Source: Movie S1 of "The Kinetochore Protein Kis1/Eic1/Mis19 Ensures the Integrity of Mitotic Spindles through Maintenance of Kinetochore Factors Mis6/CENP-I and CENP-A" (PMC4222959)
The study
The authors screened randomly mutagenised fission yeast (Schizosaccharomyces pombe) under the fluorescence microscope for temperature-sensitive mutants with altered microtubule organisation. They then studied one mutant, kis1-1, by live imaging of mitosis alongside wild-type cells.

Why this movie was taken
It is the wild-type reference for the mutant movies. One living wild-type cell expresses GFP-Atb2 (alpha2-tubulin, marks microtubules, shown green) and Sid4-CFP (marks the spindle pole bodies, the yeast counterpart of centrosomes, shown red). The cell was grown at 36°C, the temperature that is restrictive for the mutant, for 3–6 h according to the caption. Single panel, two colours merged. The methods describe live images as deconvolved z-sections merged into one projection. One image per minute for 14 min (15 frames, labelled T=0 to T=14). Scale bar 5 µm.

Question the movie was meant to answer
In a wild-type cell at 36°C, how do the microtubule signal and the two spindle pole bodies change in position, length and brightness during mitosis, and when?

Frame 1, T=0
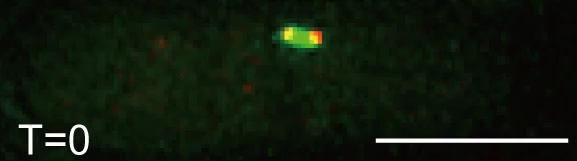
Fission yeast divides its chromosomes inside an intact nucleus, with a spindle built between two spindle pole bodies (SPBs) set in the nuclear envelope. Known from other work: on mitotic entry the long cytoplasmic interphase microtubules disassemble, and tubulin is reused for a bipolar intranuclear spindle. Kinesin-5 Cut7 pushes the SPBs apart, and the spindle then holds a fairly steady length of about 2–3 µm while kinetochores attach and chromosomes bi-orient. Once the checkpoint is satisfied, anaphase follows: chromatids move to the poles and antiparallel midzone microtubules slide and grow, driving the SPBs toward the cell ends. SPB separation over time therefore reads out force balance and attachment, and this wild-type cell sets the normal timing at 36°C against which kis1-1 can be judged.

The cell has already entered mitosis and is at an early stage, probably prophase to prometaphase. Its two Sid4-marked SPBs have separated by only about 0.8 µm, and a short, bright GFP-Atb2 bar bridges them, so the spindle is already bipolar. The rest of the cytoplasm holds only diffuse tubulin signal with no long bundles, consistent with the interphase array having been dismantled. The spindle lies roughly along the cell's long axis. Chromosomes and kinetochores are unlabelled, so their attachment cannot be judged.

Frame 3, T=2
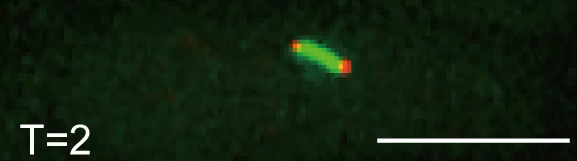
The spindle is still in its assembly phase. The two SPBs are being pushed apart while microtubules lengthen between them, most likely by Cut7 sliding antiparallel microtubules as their plus ends grow. The Sid4-marked SPBs go from about 0.75 µm apart to about 1.2 µm in the first minute, then about 1.4 µm in the second. That may be the start of slowing, but two steps measured in projection cannot establish it, since a spindle tilting in depth would also change its apparent length.

GFP-Atb2 still fills the whole span between the poles as one slimmer, continuous bundle, so separation is matched by polymerisation or sliding rather than by thinning at the middle. The SPBs now cap its tips distinctly. At T=1 a faint tubulin stub about 0.5 µm long also leaves one SPB at a steep angle to the spindle and is gone a minute later. It may be a short-lived astral microtubule or a stray intranuclear one, and without a nuclear-envelope marker these cannot be told apart.

The spindle has also swung about 20° off the cell's long axis. Short intranuclear spindles commonly pivot in fission yeast, probably because they are not yet firmly constrained by the nucleus or cell cortex. At this length, anaphase elongation has not begun.

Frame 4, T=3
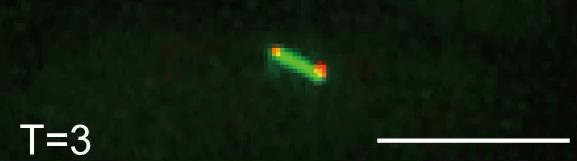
The spindle stopped lengthening over this minute, so the outward push on the SPBs is, for now, no longer producing net separation. The Sid4 foci are about 1.25 µm apart, against 1.4 µm before. That difference is only a pixel or two and could come from slight tilting in depth, so I read it as a pause rather than a real shortening. A pause would fit outward Cut7 sliding being opposed by inward forces, probably from minus-end-directed kinesin-14s and from kinetochore attachments as they form, but neither is labelled here.

GFP-Atb2 still runs unbroken from pole to pole as a narrow bundle, so bipolarity is intact. The spindle keeps its angle of just over 20°, so the earlier swing has not continued. Both SPBs have shifted together by about 0.6 µm along the cell, but the cell's faint outline, visible in the diffuse GFP-Atb2, shifts by about 0.5 µm the same way. The whole cell therefore moved in the field, and the spindle stayed nearly still inside it. There is still no sign of anaphase.

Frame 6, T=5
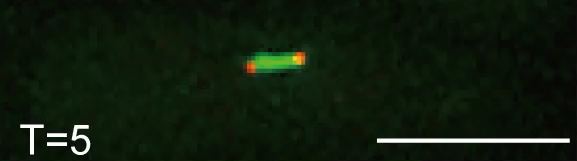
The spindle is holding its length while pivoting, which supports reading the T=3 stall as a plateau with outward and inward forces near balance. The SPBs are about 1.3 µm apart, the same as two minutes ago. They briefly looked closer at T=4, about 1 µm, but the bar was also thicker then and the separation recovered within a minute. Tilting out of the image plane explains that more simply than a real collapse and regrowth.

The main movement is rotation: between T=4 and T=5 the spindle swung nearly 40°, passing through the cell's long axis to about 10° on the other side. It turned mostly about one end, one SPB moving about 0.9 µm while the other stayed almost in place. The short spindle is therefore not locked in orientation, probably because it turns within the nucleus or with it. Its centre also moved about 0.6 µm along the cell since T=3, while the faint cell outline moved 0.2 µm or less, so most of this is the spindle, or the nucleus carrying it, moving inside the cell.

GFP-Atb2 still spans pole to pole without a gap, and no cytoplasmic array is evident. This fits attachment and bi-orientation still under way, but kinetochores are unlabelled. Anaphase elongation has not begun.

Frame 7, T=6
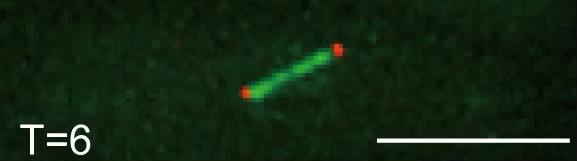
The spindle has broken out of its plateau: pole-to-pole distance roughly doubled in one minute, from about 1.3 to 2.7 µm, so outward sliding and microtubule growth now seem to exceed the inward forces. This could be the start of anaphase B, but 2.7 µm is also within the usual metaphase length for fission yeast, so a late burst of pre-anaphase elongation remains possible. Continued elongation would favour anaphase.

Some of the jump may be the spindle swinging back into the image plane, since projection hides tilt. However, the T=5 bar was the slimmest of the short-spindle stage, unlike the thick one at T=4, so it gives no positive sign of strong foreshortening.

GFP-Atb2 now forms a thinner, dimmer bundle linking both SPBs, as expected if much the same polymer is spread over a greater length. The earlier bars were clipped at the top of the display range, so the size of the drop cannot be judged. The bundle is slightly weaker near the middle, with no bright midzone yet. The spindle has turned a further 13°, to about 25° off the long axis, and no astral microtubules are evident.

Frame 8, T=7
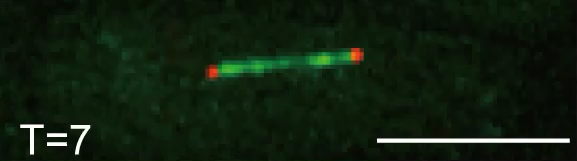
The spindle is still elongating, which favours the reading that anaphase B had begun by about T=6. Pole-to-pole distance has gone from about 2.7 to 3.8 µm, now beyond the 2–3 µm usual before anaphase. Two consecutive gains of over 1 µm are hard to attribute to tilt alone, though part of the first may still be. Both SPBs moved outward, as expected if antiparallel microtubules are sliding apart and growing at their plus ends; Cut7 and Klp9 are known to drive this sliding.

GFP-Atb2 still links the poles, but the bundle is thinner and patchy, strongest in the polar halves and weakest near the middle. Probably only interpolar microtubules cross the centre, with shortening kinetochore microtubules adding signal nearer the poles, but neither class is marked separately. In other wild-type cells such a central dip is typical up to anaphase A, before the midzone becomes the densest part (PMC6468777). A strong midzone has not formed here.

The spindle has swung back from 25° to about 7° off the cell's long axis. No astral microtubule is seen joined to either SPB. A faint tubulin streak does lie in the cytoplasm about 2.5 µm ahead of one SPB; it may be a cytoplasmic microtubule partly out of focus, but one frame cannot show that. Confinement by the nucleus or the narrow cell may be aligning the spindle.

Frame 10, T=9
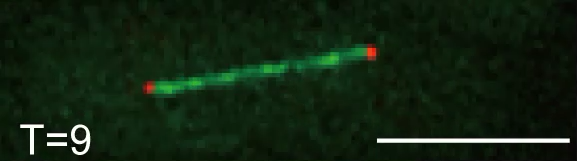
Anaphase B is now running at a steady pace, so the motors are sliding interpolar microtubules apart while plus-end growth keeps the two halves overlapping. The SPBs separate from about 3.8 to 4.8 to 5.8 µm, close to 1 µm per minute in each step. This makes an anaphase B start between T=5 and T=7 very likely, though with chromosomes unlabelled it cannot be timed more closely. Sliding alone would use up the overlap, so a spindle that has more than doubled since T=6 without breaking must have added tubulin, most likely at the midzone.

The GFP-Atb2 bundle stays thin and straight, so it bears the load without visible buckling. The central weakness seen at T=7 is gone at T=8. That would be expected if kinetochore microtubules had shortened and overlap now filled the middle, but the bright patches shift between minutes, so it proves neither.

One SPB accounts for most of the displacement, about 1.7 µm against 0.4 µm. The faint cell outline moves about 0.3 µm the same way, so drift explains part of the difference, but the spindle is also shifting inside the cell toward one end. It stays about 10° off the long axis, and no astral microtubules are evident.

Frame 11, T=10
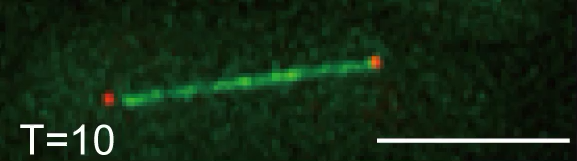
The spindle is still in anaphase B and has not slowed: pole-to-pole distance rises from about 5.8 to 7.0 µm, matching or slightly exceeding the earlier 1 µm per minute. Sliding and tubulin addition are therefore still keeping pace with each other. One SPB makes nearly all the outward movement, about 1.1 µm, while the other barely advances. The faint cell outline moves along its axis by only about 0.1 µm, so the asymmetry is real: the spindle grows while shifting as a whole toward one cell end. The sideways shift of about 0.3 µm in both SPBs is mostly shared by the outline, so it is mainly whole-cell movement.

A gap of a few tenths of a micron now separates the leading SPB from the end of the GFP-Atb2 bundle. Real detachment is unlikely, because that pole was still driven outward and tubulin overlaps the SPB at the opposite end. Movement between the two colour exposures would explain both offsets.

The bundle remains straight and continuous between its ends. Its brightest patches lie near the centre, possibly the antiparallel overlap, but such patches have shifted every minute. No astral or post-anaphase microtubules are evident.

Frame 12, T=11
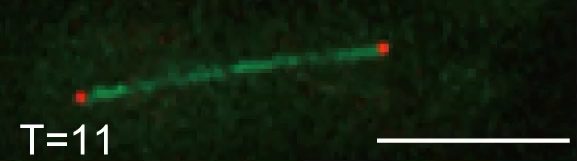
Anaphase B continues at nearly full speed, with the SPBs moving from about 7.0 to 8.0 µm apart, so sliding and midzone growth have still not run down. The leading SPB moves outward by about 0.7 µm and the other by about 0.2 µm with a further sideways shift. The faint cell outline shifts by about 0.2 µm in that same direction, so within the cell the trailing SPB is almost stationary and the leading one still makes nearly all the movement, approaching one cell end.

The GFP-Atb2 bundle is clearly dimmer, by about 40% per unit length, while the diffuse tubulin signal falls only about 15%. Bleaching or image scaling therefore explains part of it at most. Fewer microtubules per cross-section would explain the rest; in other wild-type cells microtubule number falls through anaphase B (PMC6468777). A brighter stretch of about 1 µm lies close to the middle, a plausible antiparallel overlap, but similar signal near one pole and several weak spots make that uncertain. Any bowing is within about a pixel.

The gap at the leading SPB has mostly closed, further evidence against detachment at T=10. No astral or post-anaphase microtubules are evident, nor any sign of spindle disassembly.

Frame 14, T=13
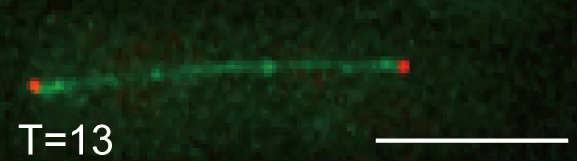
Anaphase B is still driving the SPBs apart, perhaps slightly more slowly: they go from about 8.0 to 8.8 to 9.6 µm, or 0.8 µm per minute against roughly 1 before. That difference is only about a pixel per step, so it hints at slowing without establishing it. The balance between the poles changes. Allowing for small shifts of the faint cell outline, the leading SPB advances about 0.7 µm and then only about 0.3 µm, as it comes within roughly 0.5 µm of the cell end. The other still has about 2 µm ahead of it and picks up from 0.2 to about 0.5 µm. The leading pole is probably meeting the cell end or crowded contents there. The spindle turns to within about 3° of the cell's long axis, probably guided by the narrow cell.

GFP-Atb2 becomes very faint in one half at T=12 but fills in by T=13, so the bundle did not break there. A bright spot stays about 3.5 µm from the slower-starting SPB and moves with it, drifting farther off centre; it may mark microtubules anchored to that pole, which weakens my reading of the T=11 bright stretch as overlap. The bundle now bows by about 0.2 µm, possibly under compression. Tubulin is brighter beside both poles, but no clear astral or post-anaphase array is visible.

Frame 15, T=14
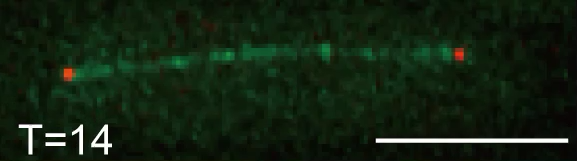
Anaphase B is still under way but now looks slower: the SPBs separate from about 9.6 to 10.2 µm, a gain of 0.6 µm after 0.8 in each of the two previous minutes and about 1 before. This supports the slowdown suspected at T=13. Both SPBs shift about 1 µm the same way, and the faint cell outline shifts about 0.6 µm with them, so part of this is movement of the whole cell. Within the cell, the pole that had led no longer advances and may slip back slightly, still near its cell end. The other pole makes all the gain, about 0.8 µm, with roughly 1.5 µm left ahead of it. Blocked advance at one cell end is therefore a likely contributor to the slowdown. Motors may also be running short of antiparallel overlap, which is not marked here.

The GFP-Atb2 bundle is fainter and more broken up, yet its dim stretches still align between the poles, so I see no clear break. The bright spot remains 3.5 µm from the same SPB, further support for anchoring to that half-spindle. The bow persists at about 0.3 µm, consistent with compression. The brighter tubulin at one pole has faded.

The movie ends before spindle disassembly or any clear post-anaphase array, so it gives this wild-type cell's elongation from about T=5, but not its final length.

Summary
Fission yeast segregates chromosomes inside an intact nucleus, using microtubules that link two SPBs and motors that push them apart. At T=0 this cell was already in mitosis, with Sid4-marked SPBs about 0.8 µm apart and a short, bright GFP-Atb2 bar between them. The spindle reached about 1.4 µm by T=2, then stalled near 1.0–1.4 µm until T=5 while it pivoted. Outward and inward forces were probably near balance as kinetochores attached, though neither motors nor kinetochores were labelled.

Between T=5 and T=6 the spindle broke out of this plateau, and very likely entered anaphase B between T=5 and T=7; chromosomes are unlabelled, so onset is inferred from elongation alone. It reached 3.8 µm at T=7, 8.0 µm at T=11 and 10.2 µm at T=14. Elongation ran near 1 µm per minute, then fell to 0.8 and finally 0.6. Such growth without a break requires sliding plus added microtubule length, known from other work to occur mainly in the midzone. One SPB led, coming within roughly 0.5 µm of a cell end by T=13; it then stopped, and the other supplied the remaining elongation. The bundle thinned and dimmed, but no disassembly or post-anaphase array appeared.

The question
The movie answers this partly. Pole separation is clear: slow assembly and plateau at T=0–5, abrupt elongation from T=5–6, steady elongation to T=11, and probable slowing at T=12–14. The SPBs stay at or near the spindle ends and move toward opposite ends of the cell, unequally, while the spindle turns close to its long axis. GFP-Atb2 changes from a compact bar, too bright for the display range (T=0–5), to a thin, patchy bundle (T=7, T=11, T=14). From T=6 to T=14 its brightness per unit length falls about fivefold relative to the diffuse tubulin, while length rises nearly fourfold. Uniform bleaching or scaling should not change that ratio, so much of the dimming is probably real thinning. The summed signal shows no steady trend, compatible with a similar amount of polymer spread over a longer spindle. Other wild-type cells keep total polymer roughly constant while microtubule number falls (PMC6468777). Image processing limits the precision. Sid4 foci show no clear biological brightness change. Mitotic entry, final length and disassembly fall outside the movie, and one cell cannot show normal variation.

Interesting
First, the plateau spindle was only about 1.3 µm long, below the usual 2–3 µm, and swung by up to 40° in a minute. It might be a shorter force balance in a spindle free to turn with or within the nucleus. The companion kis1-1 cell, also at 36°C, lengthened from about 0.7 to 3.2 µm in four minutes without such a plateau, so heat alone does not impose it, though the mutant may lack inward forces. Confidence is low, since tilt shortens projected length. Measuring SPB distance in 3D with a nuclear-envelope marker, in wild type at 25 and 36°C, would test this.

Second, a GFP-Atb2 spot stayed about 3.5 µm from one SPB from T=12 to T=14, suggesting stable microtubules anchored to that half-spindle. Confidence is low to moderate, as the bundle is faint and other patches shifted. Photobleached marks, with Ase1 labelling the overlap, would test it.

Third, the late spindle bowed by 0.2–0.3 µm and elongation slowed as the leading SPB stopped near the cell end, suggesting that this pole met resistance. Confidence is low to moderate, since the bow is small, the cell outline is faint and overlap could be running out instead. Laser-cutting the spindle and imaging cell ends and Ase1 could separate these.

